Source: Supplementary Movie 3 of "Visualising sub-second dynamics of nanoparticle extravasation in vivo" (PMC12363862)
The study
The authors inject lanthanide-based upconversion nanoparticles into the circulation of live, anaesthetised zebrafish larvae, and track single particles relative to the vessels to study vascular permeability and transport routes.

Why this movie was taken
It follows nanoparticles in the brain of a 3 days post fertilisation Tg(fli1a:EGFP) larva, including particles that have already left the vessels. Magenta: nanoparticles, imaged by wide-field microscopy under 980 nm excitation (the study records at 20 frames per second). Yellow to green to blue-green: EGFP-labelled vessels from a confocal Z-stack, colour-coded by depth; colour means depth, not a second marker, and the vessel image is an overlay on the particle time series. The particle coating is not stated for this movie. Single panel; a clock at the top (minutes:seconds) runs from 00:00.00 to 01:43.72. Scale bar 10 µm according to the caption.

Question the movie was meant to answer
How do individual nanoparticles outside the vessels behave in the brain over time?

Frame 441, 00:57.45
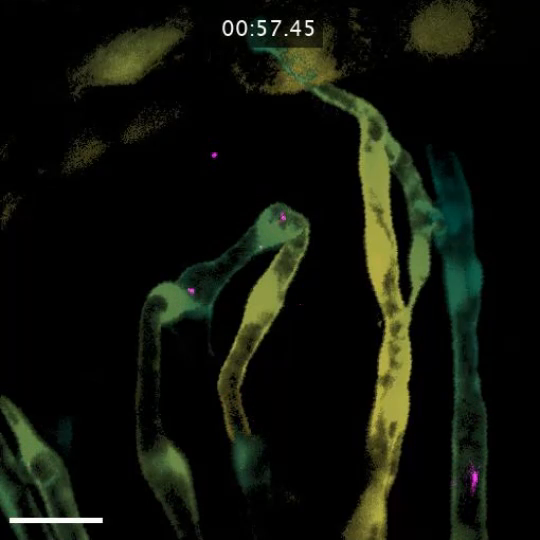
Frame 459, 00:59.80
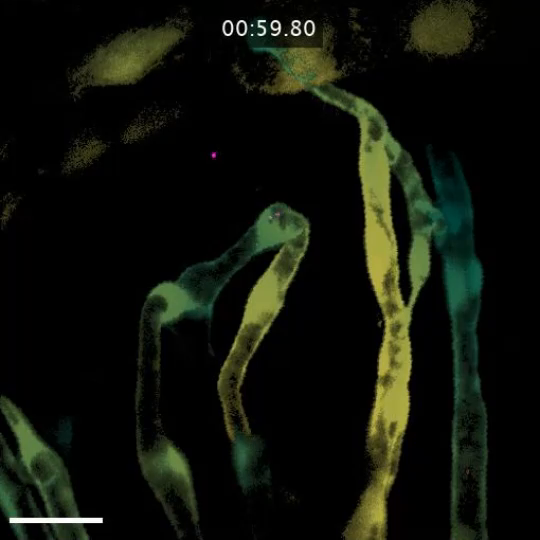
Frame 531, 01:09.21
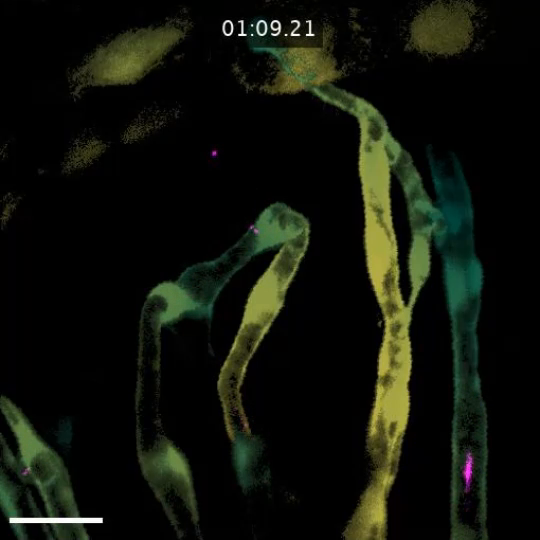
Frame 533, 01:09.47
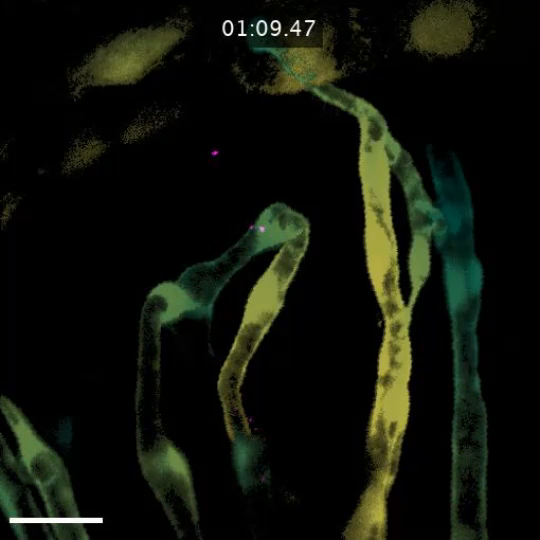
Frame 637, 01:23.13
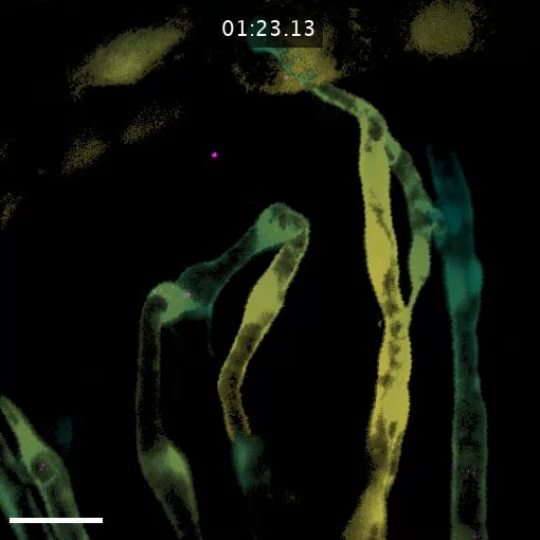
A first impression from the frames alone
The wall-held particle crosses the limb beside a sharp endothelial border and leaves where that border meets the outer wall. Seen: the retained signal sits where the abrupt edge of the brighter swelling meets the inner wall. It then travels across the limb within about 1 µm of that edge, waits where the edge reaches the outer wall, and moves into tissue there (01:02.15, 01:05.35, 01:09.21, 01:14.18, 01:20.00). The notes call this transport around the circumference but do not link it to the border. Known: at this age tight junctions stopped gold nanoparticles in other larvae while vesicular transcytosis was high (PMC6726461). Inference: the edge could be a junction between two endothelial cells with different EGFP levels, or the margin of one cell's perinuclear bulge. The particle may follow a cell margin, junction-associated cytoskeleton or a perivascular process lying along it. This gives the exit a specific candidate site. Depth and overlay registration are unmeasured.

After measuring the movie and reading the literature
Particle exits beside, but crosses, a wall edge
In one of one exits seen in this movie, a nanoparticle held on a fish brain vessel crossed the vessel and left close to a brightness edge in the vessel wall, but it cut across that edge rather than running along it, and one exit cannot show whether the edge matters.

What cannot be tested comes first. There is no nuclear or junction label, no particle depth, and one exit in this movie, so whether the border guides particles cannot be settled here.

What is seen is clear. A nanoparticle held at the inner wall of a brain capillary, beside a bright endothelial swelling, drops out for a few frames, reappears close by, and crosses the limb in about four seconds. It waits about eight seconds at the outer wall and then moves into tissue. That it is one particle throughout is inferred from the short gap and smooth track.

The claimed relation to the endothelial border is half right. The exit is near the place where the edge meets the outer wall: 1-3 px along the wall contour, or about 6 px from a straight edge extrapolated from inside the limb. But the particle does not travel along the edge. It starts 6.7 px on the bright side and ends 6.4 px on the dim side, and no rigid shift of the particle channel removes that crossing. The edge is itself a gradual step about 9 px wide.

How unusual is such closeness? My first estimate said it was common, but that measure counted texture inside the vessel. Measured along the wall, only 4-9% of it is as close to a transition, or 14-24% once registration error is allowed. This goes against dismissing the finding outright. It remains a single exit, with the edge noticed after the event. Lumen particles suggest a channel offset of about 4 px, and the scale bar may be mislabelled, which would double distances.

Repetition does not help it: 0 of 2 testable movies show an exit at such an edge, and the in-vitro movie cannot test it. In the paper's Fig. 4b three exits lie over a bright swelling itself, which would suit a role for the thick part of a cell at least as well as its margin. Mouse imaging found nanoparticles near nuclei in venules but not gathered at cell boundaries, and at 3 dpf tight junctions stop gold in zebrafish.

I therefore read this as one more case of the slow wall-held transport and directed exit the paper reports, probably beside the edge by coincidence. A link to a thick cell region is possible; guidance along a junction is unlikely but untested. Scoring many exits against labelled nuclei and junctions, with random wall positions as control, would decide.

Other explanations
Thick (perinuclear?) cell region or its margin sets the site, about 22%. For: proximity here; Fig. 4b exits lie over a swelling; nanoparticles sit near nuclei in mouse venules. Against: final wait is on the edge's dim side; capillaries showed no perinuclear preference; no nuclear label.
Guidance along a junction or cell margin, about 8%. For: route stays within about 8 px of the edge. Against: it crosses it; the edge is not shown to be a junction; tight junctions stopped gold at 3 dpf, which concerns passage between cells, not movement beside them.
Path on the outside of the vessel or a perivascular process, about 10%. For: the second particle ends near (244, 188), close to where the first was at about (240, 187) early on. Against: nothing shows a process there; depth unknown.
Identity switch at the dropout, about 5%. For: missing frames and other particles passing. Against: it reappears 6-7 px away and moves smoothly.

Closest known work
PMC8257611 (opened, passages) is nearest outside the source: nanoparticles tracked in mouse brain endothelium in vivo, enriched near nuclei in venules but not capillaries, with no clustering at cell perimeters or contact sites. Differs: mouse, receptor-targeted liposomes, many particles. It argues against the border reading.
PMC12363862 (opened): same movies and event type, no border analysis.
PMC6726461 (opened, passages): 3 dpf zebrafish; gold carried in vesicles and stopped at tight junctions; no map of exits relative to cell margins.
PMC13529746 (search result only): VE-cadherin-EGFP zebrafish with cancer cells.
Left as new: one exit positioned beside an EGFP edge.

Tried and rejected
First chance estimate (27-71% of wall near an edge): withdrawn; a wall-contour measure gives 4-24%.
My first reading that the exit misses the corner where edge meets wall: withdrawn; on the contour it lies 1-3 px from the transition.
Travel parallel to the edge: rejected; signed offset changes sign under every shift tried except a 5 px leftward one's scale of +1.7 to -11.4, which also changes sign.
Transit perpendicular to the limb: not a good fit either, 25 vs 45 deg.
Channel misalignment as the whole explanation: rejected, best shift about 4 px, but it prevents a claim of contact.
Spot width as proof of a wrong scale bar: suggestive only, display thresholding narrows spots.
Fig. 4b as the same vessel: rejected by eye.

